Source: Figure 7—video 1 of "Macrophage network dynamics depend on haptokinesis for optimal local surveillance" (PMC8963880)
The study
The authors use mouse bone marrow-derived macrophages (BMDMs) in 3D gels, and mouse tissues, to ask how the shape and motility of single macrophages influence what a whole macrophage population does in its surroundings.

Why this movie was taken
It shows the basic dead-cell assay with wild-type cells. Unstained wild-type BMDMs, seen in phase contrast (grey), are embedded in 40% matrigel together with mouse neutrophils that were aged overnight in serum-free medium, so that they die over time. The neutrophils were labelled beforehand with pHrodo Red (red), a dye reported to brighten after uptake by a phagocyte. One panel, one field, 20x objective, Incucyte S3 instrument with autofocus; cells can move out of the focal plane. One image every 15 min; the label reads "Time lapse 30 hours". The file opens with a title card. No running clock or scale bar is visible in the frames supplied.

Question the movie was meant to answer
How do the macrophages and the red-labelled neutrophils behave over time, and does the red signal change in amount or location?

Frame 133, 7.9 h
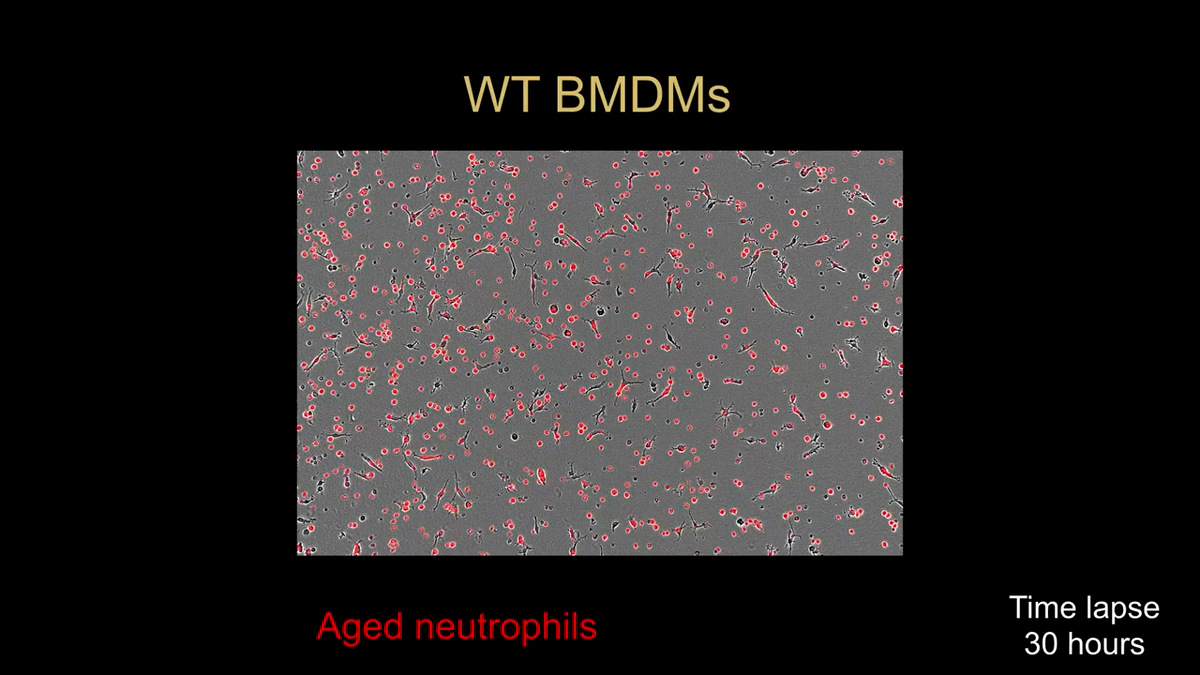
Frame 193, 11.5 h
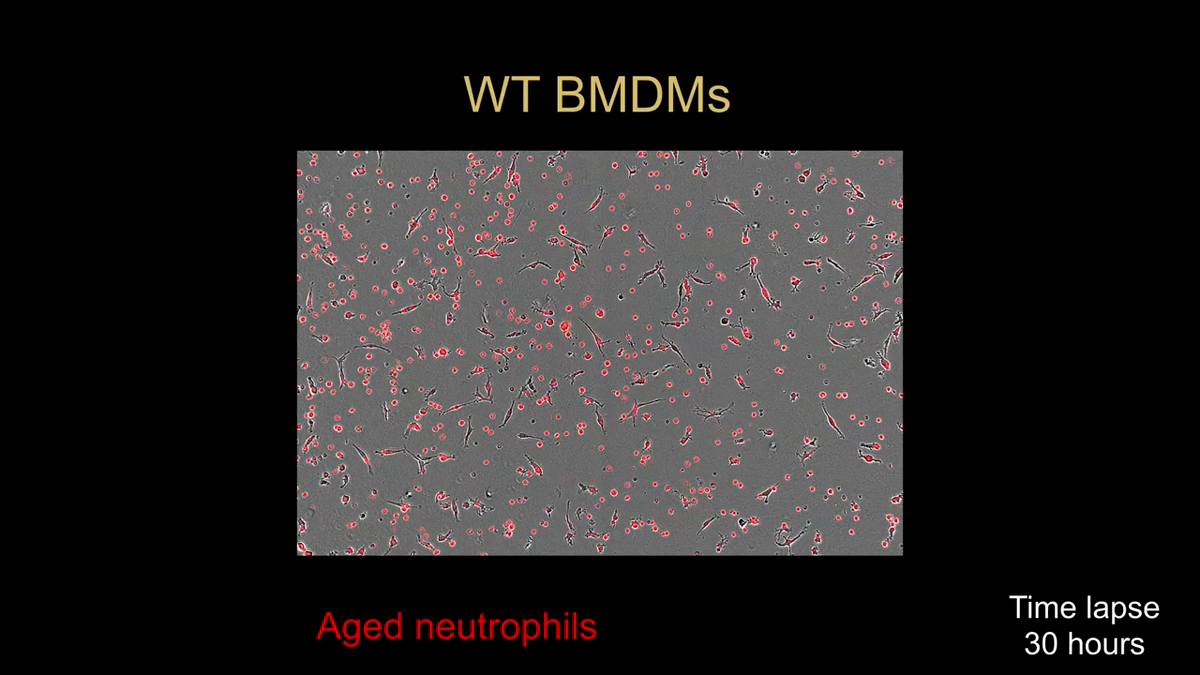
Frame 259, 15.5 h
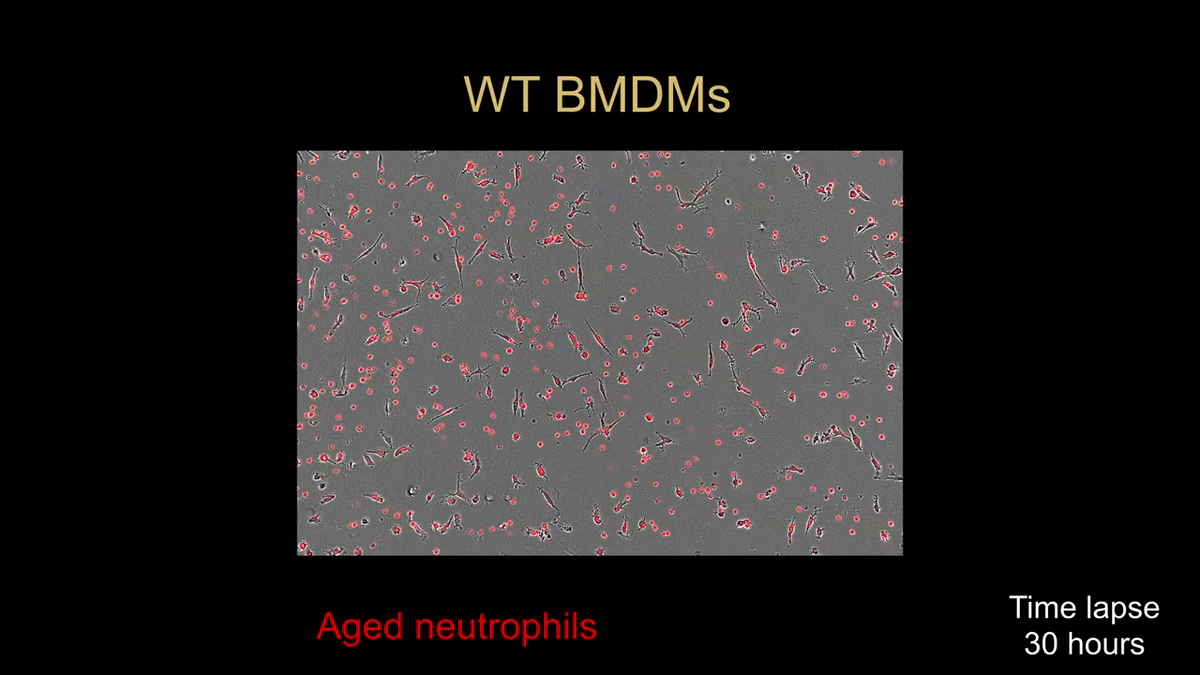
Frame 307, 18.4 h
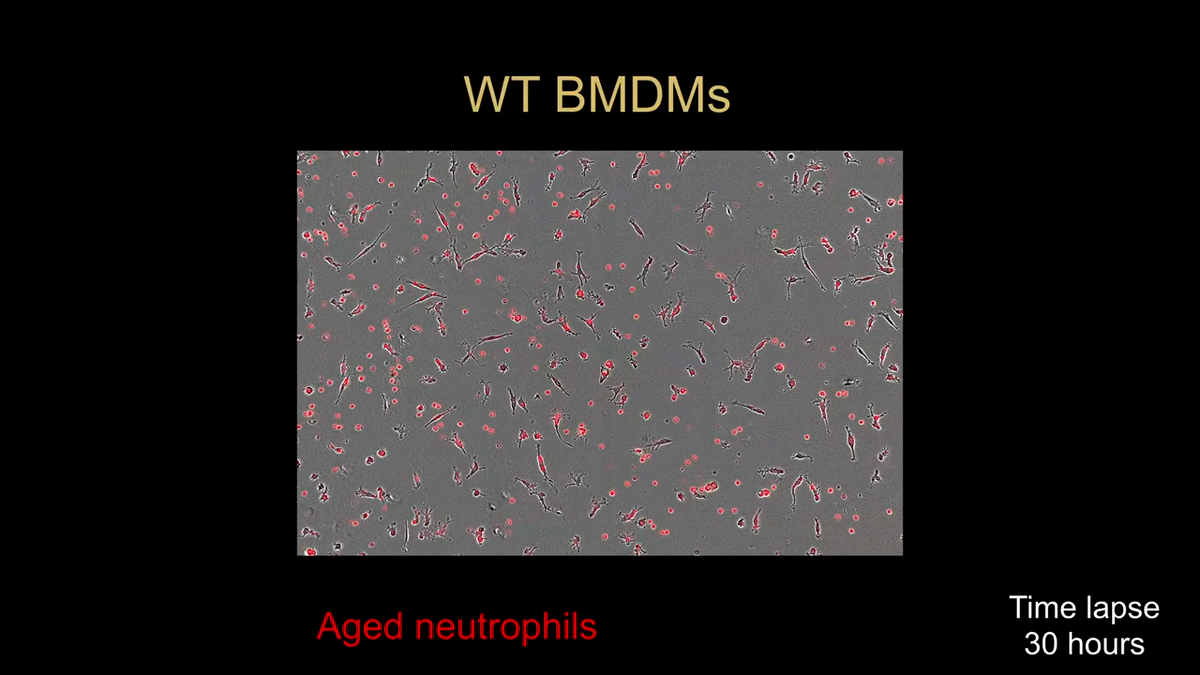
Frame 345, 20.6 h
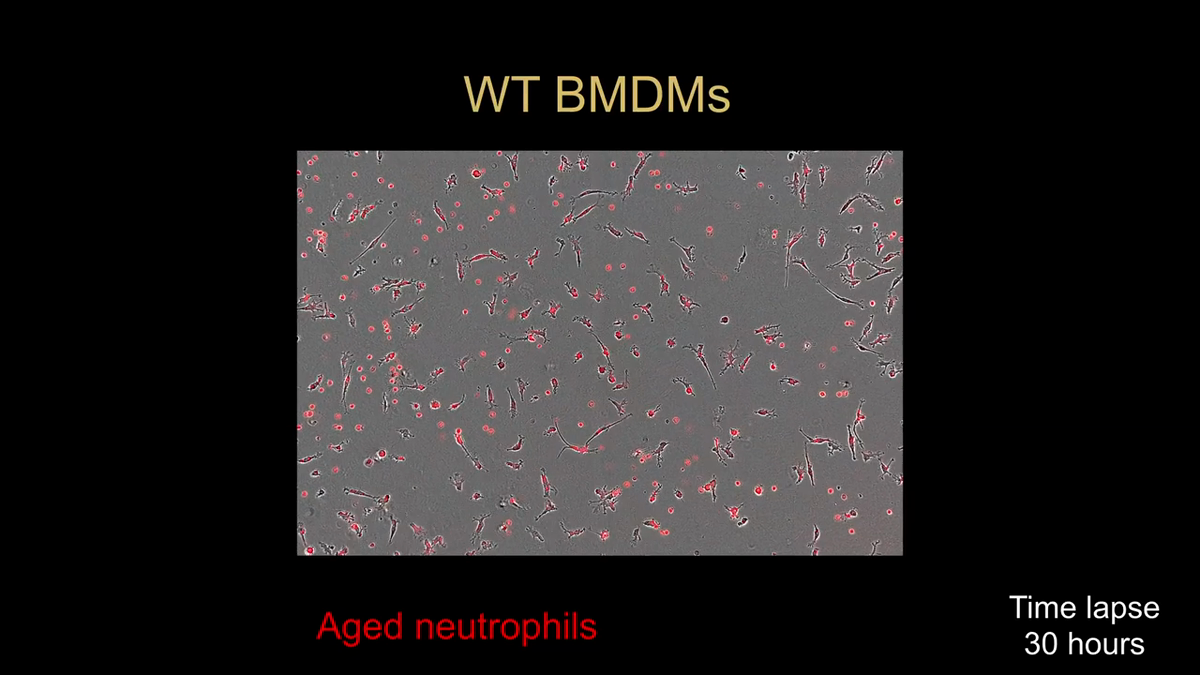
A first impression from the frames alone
The chance that a surviving corpse is removed rises for most of the recording, then seems to stall with about 40 left. The note counts (about 450, 360, 240, 170, 125, 105, 85, 74, 54, 45, 40) mean fractional loss climbs from about 5% per hour to over 10% per hour, then nearly stops in the last hour. Simple random encounter with a constant macrophage population and identical corpses predicts a constant fraction, and macrophage satiation predicts a falling one. The rise could come from macrophages becoming longer and more mobile, from priming by earlier meals (known in other work on continual efferocytosis), or from corpses becoming more recognisable with age. The late stall suggests a resistant or inaccessible fraction. Counts are approximate, and the last interval is short, so the stall is less certain than the rise.

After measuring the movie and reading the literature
Dead cells vanish faster as macrophages roam more
In one movie of 546 tracked dead neutrophils, the chance per hour that a remaining one disappears rises about 1.6- to 2.1-fold between hours 4 and 27, alongside growing macrophage movement through the gel, while the reported stall at the end was not confirmed.

What is missing comes first. Macrophage speed was not tracked, corpse ageing and priming were not tested, and one figure supplement of this assay was not viewed because all calls were spent.

The first reader proposed that the removal chance per surviving corpse rises and then stalls. I followed 546 fixed red corpses over 121 distinct images. Removal runs near 10 %/h early, drops to 7-8 %/h, then reaches 10-12 %/h at 19-25 h and is noisy afterwards. From 4 h the rise is 1.6- to 2.1-fold in 4 of 4 settings. From 1.5 h it cannot be told from flat in 3 of 4. The early high value probably reflects corpses already held by macrophages (image strips). The rise was not reproduced in the one other wild-type panel, which has only 42 corpses.

The stall is not confirmed: 6 of 38 corpses were lost in the last two hours. The file repeats its final image from frame 477 on, which with small numbers could mimic a stall. I cannot tell which frames the reader counted.

Both removal and macrophage movement rise. The chance that an empty point is swept more than doubles; beside surviving corpses it rises less, because those lie in less-visited places. Dividing removal by local sweep leaves a slope of only 4-8% over eight bins, but end to end the local sweep covers about half of the rise. Sweep also increases in one wild-type movie without corpses, so meals are not needed for that part. In one Itgb1-deficient panel sweep and removal are both low, yet its few losses come mostly late while sweep is flat. That speaks against sweep as the whole story.

Fading is a less likely cause: survivors dim by about a quarter but stay above threshold, and different thresholds agree. Most removals coincide with motion, but the chance level was not measured and the share falls late.

The source paper already holds both parts. Figure 7C, read by eye, rises from about 5.6 to 9 %/h by 24 h, and Figure 5F shows growing protrusiveness. Its curves for integrin-deficient cells accelerate too, which sweep may not explain.

Conclusion: a modest rise after 4 h in one movie, most simply linked to increasing macrophage movement (about 55%); cause untested. A small added effect of corpse ageing or priming is not excluded.

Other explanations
Fading, defocus or threshold loss, about 12% as main cause. For: survivors dim 70 to 54 units, red background climbs 0 to 7.5 and phase sharpness falls from 347 to about 210, partly because cells vanish; removals with nearby motion drop from 97-99% in the first four bins to 81-95% later. Against: thresholds of 12-20 agree and corpses are at 52-62 units just before loss.
Corpses more recognisable with age, about 13%. For: end-to-end residual of 25-38% after local sweep; accelerating integrin-deficient curves. Against: little slope across the eight bins. The bulk curves count internalised pHrodo too, so delayed digestion also fits.
Priming by earlier meals, about 10%. For: same residual; removals per motion bout rise 0.21 to 0.48 or 0.24 to 0.59, though early bouts are inflated by jitter and neighbours. Against: sweep rises without corpses.
Constant hazard plus an early mixture, about 10%: not rejected from 1.5 h, rejected from 4 h.
More or longer macrophages in focus: no rise in count or length, but early counts are inflated by corpse clusters, so not excluded.
Resistant final fraction: not confirmed (6 of 38 still lost in the last 2 h). Survivors late on do lie in less-swept places (local 11.9 vs random 21.0 %/h).

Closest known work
Nearest, opened in passages: PMC8963880 (the source). Same assay, and Figure 7C already contains the rising fractional loss; it links clearance to motility. Left as new: only the hazard calculation and its comparison with local sweep in this movie, a re-analysis rather than new biology.
PMC7612538 (opened in passages): live tracking of corpse uptake in Drosophila with an agent-based clearance model; heavily loaded macrophages engulf less wound debris. Differs in organism, and the passages gave no per-corpse hazard over time.
PMC10870015 (not opened; abstract): feeding primes macrophages for continual efferocytosis; the rival's mechanism, not gel sweep.
PMC9869949 (not opened; listing): review of continual efferocytosis.
PMC6677895 (not opened; abstract): high-burden uptake goes with loss of phagocytosis, the opposite prediction.

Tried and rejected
First script failed on a missing module. Motion at the corpse itself was rejected as an encounter measure: early values (66 %/h) far exceed random points, probably from corpse jitter and crowded neighbours; replaced by corpse-free points 10-14 px away. It ran against the sweep reading, since contact so measured fell while removal rose. Phase segmentation is only a rough guide because early corpse clusters are counted. The 8-frame gap rule was not used for the last bin because losses there cannot be confirmed. My first draft said the stall was mostly a frozen image and that no trend remained after dividing by local sweep; both were too strong and are narrowed here.

